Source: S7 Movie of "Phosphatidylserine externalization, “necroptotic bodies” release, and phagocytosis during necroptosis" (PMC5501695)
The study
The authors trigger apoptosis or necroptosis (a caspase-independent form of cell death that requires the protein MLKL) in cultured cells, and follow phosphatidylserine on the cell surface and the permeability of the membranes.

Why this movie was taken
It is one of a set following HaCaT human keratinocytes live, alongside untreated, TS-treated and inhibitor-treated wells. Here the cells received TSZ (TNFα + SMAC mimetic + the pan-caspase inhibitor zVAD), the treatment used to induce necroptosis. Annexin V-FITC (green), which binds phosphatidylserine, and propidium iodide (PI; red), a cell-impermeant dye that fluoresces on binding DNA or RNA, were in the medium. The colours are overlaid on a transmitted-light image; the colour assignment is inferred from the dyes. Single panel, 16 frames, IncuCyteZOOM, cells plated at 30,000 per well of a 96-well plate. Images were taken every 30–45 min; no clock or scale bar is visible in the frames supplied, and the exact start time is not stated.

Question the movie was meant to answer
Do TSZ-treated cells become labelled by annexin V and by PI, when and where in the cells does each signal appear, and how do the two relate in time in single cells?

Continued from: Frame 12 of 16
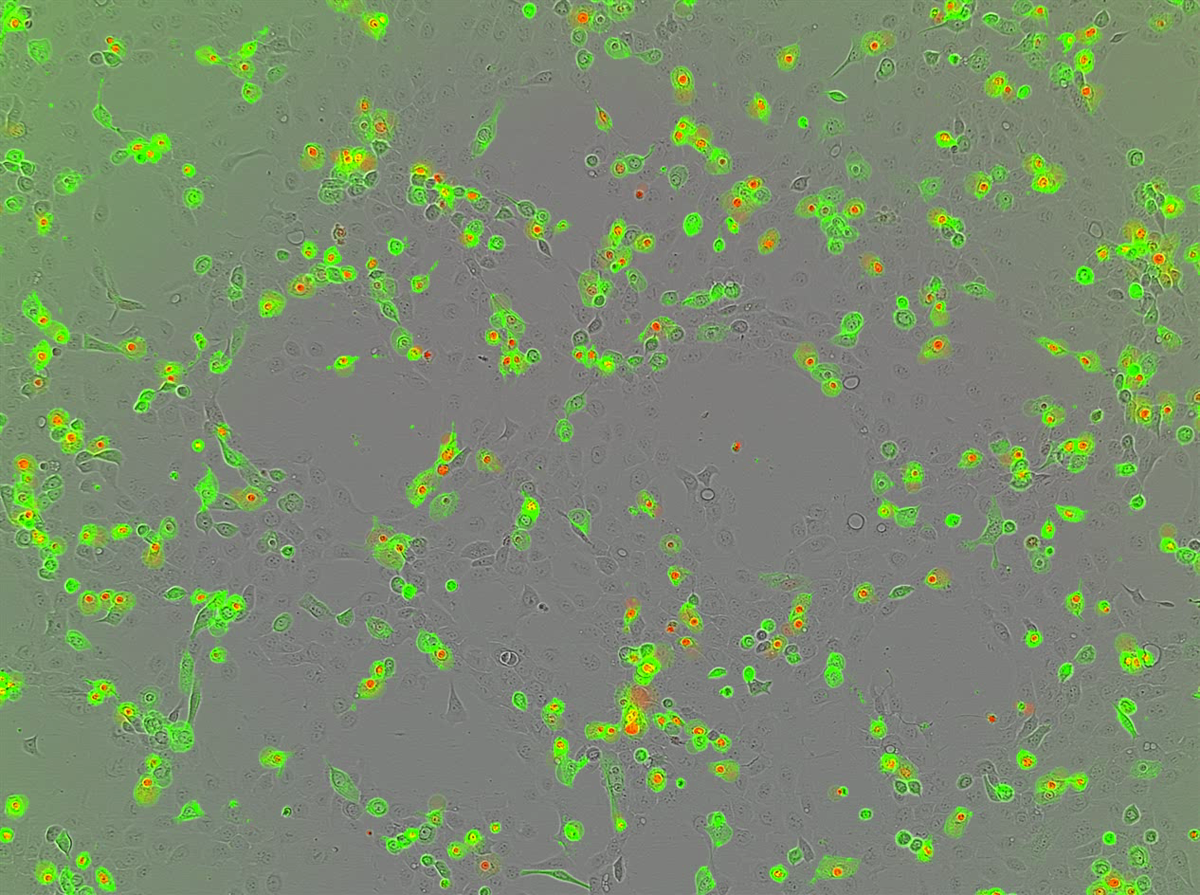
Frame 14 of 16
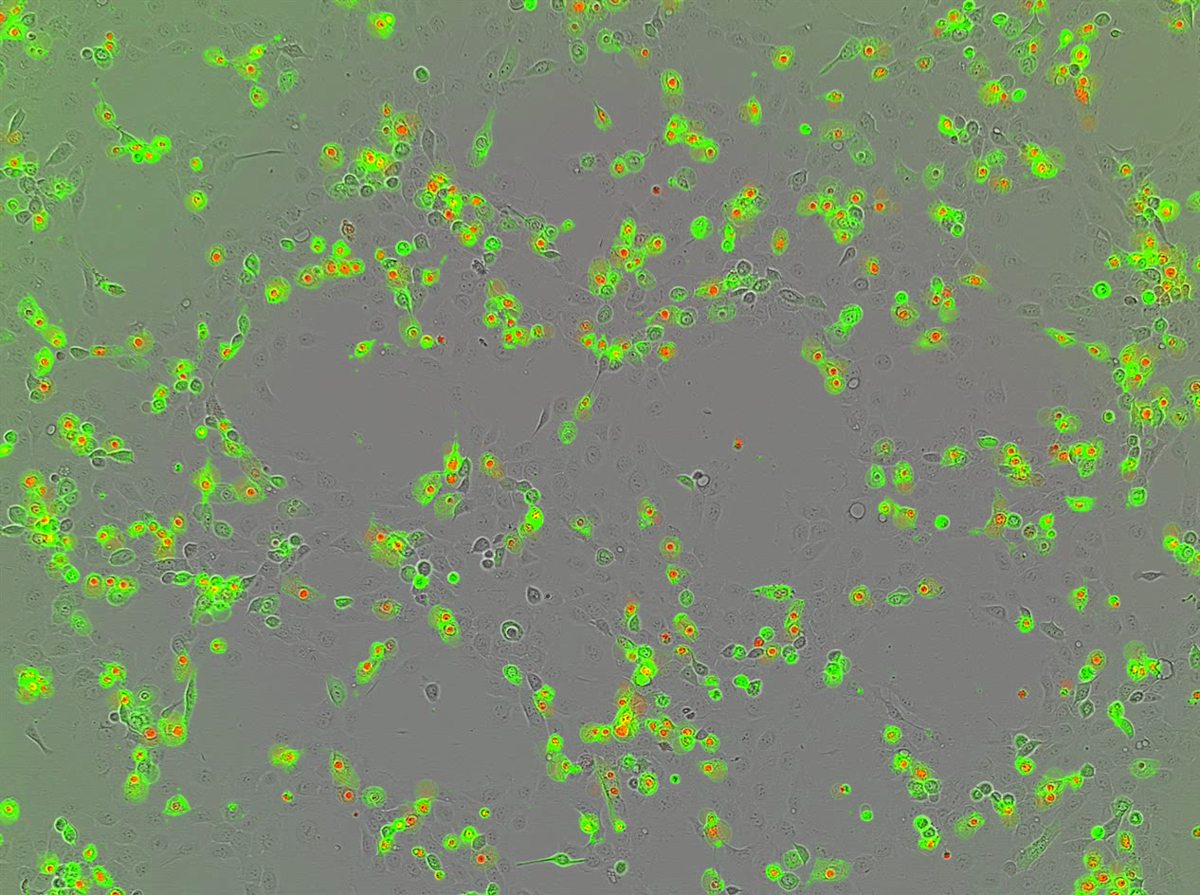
Membrane failure is now overtaking keratinocytes that had exposed phosphatidylserine while excluding PI, and few new cells are visibly joining them. In the left part of the sheet, a star-shaped annexin V-positive cell gained a PI core within one interval and kept it. An elongated cell and a broad flat one below it instead showed a faint central PI spot first, then a clear nuclear signal one image later. Permeabilisation is therefore abrupt in some cells and gradual in others, perhaps as MLKL damage competes with repair.

A flat cell nearby had only weak annexin V, then showed a strong nuclear core with diffuse PI in the next image; the diffuse part has since weakened, fitting cytoplasmic RNA loss. Strong annexin V binding is thus not required before failure, and the delay can be short.

A pale annexin V-positive cell below the PI-positive row still shows no clear PI after two intervals. A large flat cell low on the right has become weakly annexin V-positive, so recruitment continues amid unlabelled neighbours.

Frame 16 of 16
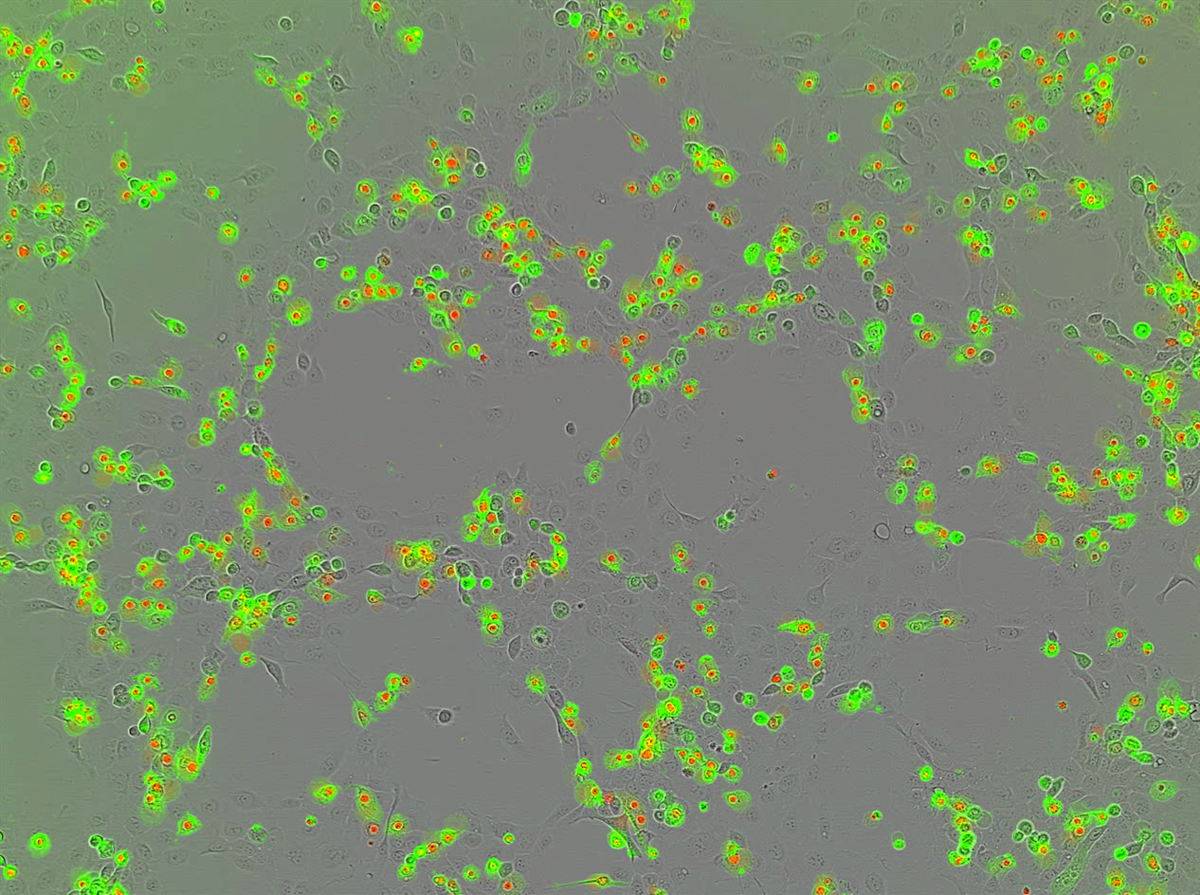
Membrane failure keeps overtaking keratinocytes that already expose phosphatidylserine, and at the end about four in five of the separate annexin V-positive cells also hold PI. In the left part of the sheet, an oval annexin V-positive cell below a PI-positive row took up PI within one interval. A rounded cell left of the upper row stayed annexin V-only for one more image before gaining a PI core, and an elongated cell near it bound more annexin V first, then PI.

Some cells never make the switch here. The armed cell on the right that rounded up has bound annexin V without clear PI for ten intervals (5–7.5 h), and a retracted cell far left is also still annexin V-only. They may be repairing their membranes or dying another way; the markers cannot tell.

A pale, rounded swelling with faint PI has appeared beside one double-positive cell and persists; like the earlier balloons, it probably holds cytosolic RNA.

Unlabelled flat cells with visible nuclei remain, so TSZ has not killed uniformly. Across followed cells, phosphatidylserine exposure usually precedes permeabilisation, by under one imaging interval to several. This fits necroptosis. This well alone cannot show that MLKL is required, but the companion well given the MLKL inhibitor NSA ends with annexin V over about 1% of the field, near the untreated well, against 13% here.

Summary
In TSZ-treated HaCaT keratinocytes, zVAD blocks caspases, so TNFα signalling can probably run through RIPK1, RIPK3 and MLKL (known from other work). Times count from the first frame, at 30–45 min per interval. At first most cells formed a flat sheet that bound no annexin V and excluded PI; the few labelled bodies were probably debris or early casualties. By frame 5 (2–3 h), about a dozen sheet cells exposed phosphatidylserine without detectable PI. By frame 7 (3–4.5 h), annexin V-positive cells had multiplied and the first followed cells were admitting PI. About a fifth of separate annexin V-positive cells held PI at frame 8, nearly half at frame 10 (4.5–7 h) and about four in five at frame 16, while recruitment slowed after frame 11. Some dying cells blew out balloons that then filled with PI. At the end dying cells lay in clumps and cords, and unlabelled flat cells remained. Necroptosis here is thus asynchronous: each cell typically exposes lipid, then loses its barrier after a variable delay.

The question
TSZ-treated cells become labelled by both dyes, usually annexin V first. Annexin V covers the cell body and outline; PI concentrates at the nucleus, sometimes with transient signal in the cytoplasm and balloons. In single cells the lead ranges from under one interval to several, and one followed cell stayed annexin V-only for ten. Frame 5 shows annexin V-only cells, frames 5–8 show cells making the switch, and frames 10–16 repeat it. The movie answers order and location clearly for many cells, but timing only partly: sampling is coarse, strong annexin V can hide weak PI, crowded cells overlap, and some near-simultaneous cases stay unresolved. It cannot itself show which proteins are required. In the companion wells, annexin V covers about 1% of the field at the last frame with the RIPK1 inhibitor nec1s or the MLKL inhibitor NSA, as in the untreated well, and about 3% with the RIPK3 inhibitor GSK872, against 13% here. That supports the RIPK1–RIPK3–MLKL route.

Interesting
1. Pale domes rise from annexin V-positive cells before PI enters, then fill with PI and fade (frames 7–12); in other cells PI fills the body and shrinks to a nuclear core, or starts as a small central spot. Swollen cytosol whose RNA binds PI and then leaks or decays would explain the first two, slow dye entry the third. Sure of the pattern, unsure of the cause. Test: RNase treatment, a DNA-selective dye and minute-scale imaging.

2. The annexin V-only phase varies greatly between neighbours, and some cells stay unlabelled. MLKL reaching a lytic threshold at the membrane (shown in other epithelial cells, PMC7305196) or ESCRT-III repair could set the delay; annexin V-only cells may still be rescuable (PMC6551822). Sure of the variation; the mechanism here is a guess. Test: an MLKL reporter with CHMP4B imaging, ESCRT-III knockdown, and adding NSA after exposure.

3. Dying cells end in cords and clumps beside widened, thinly populated gaps (frames 10–16). The TS well, where caspases are not blocked, clumps even more and the untreated sheet does not, so this is not special to necroptosis. Dying cells may contract and pull neighbours together, or death may spread locally, as necroptosis of one epithelial cell hastens its neighbour's in other work (PMC7305196). Moderately sure of the rearrangement, unsure of the cause. Test: nuclear tracking, spatial statistics across wells, and myosin or MLKL inhibition.

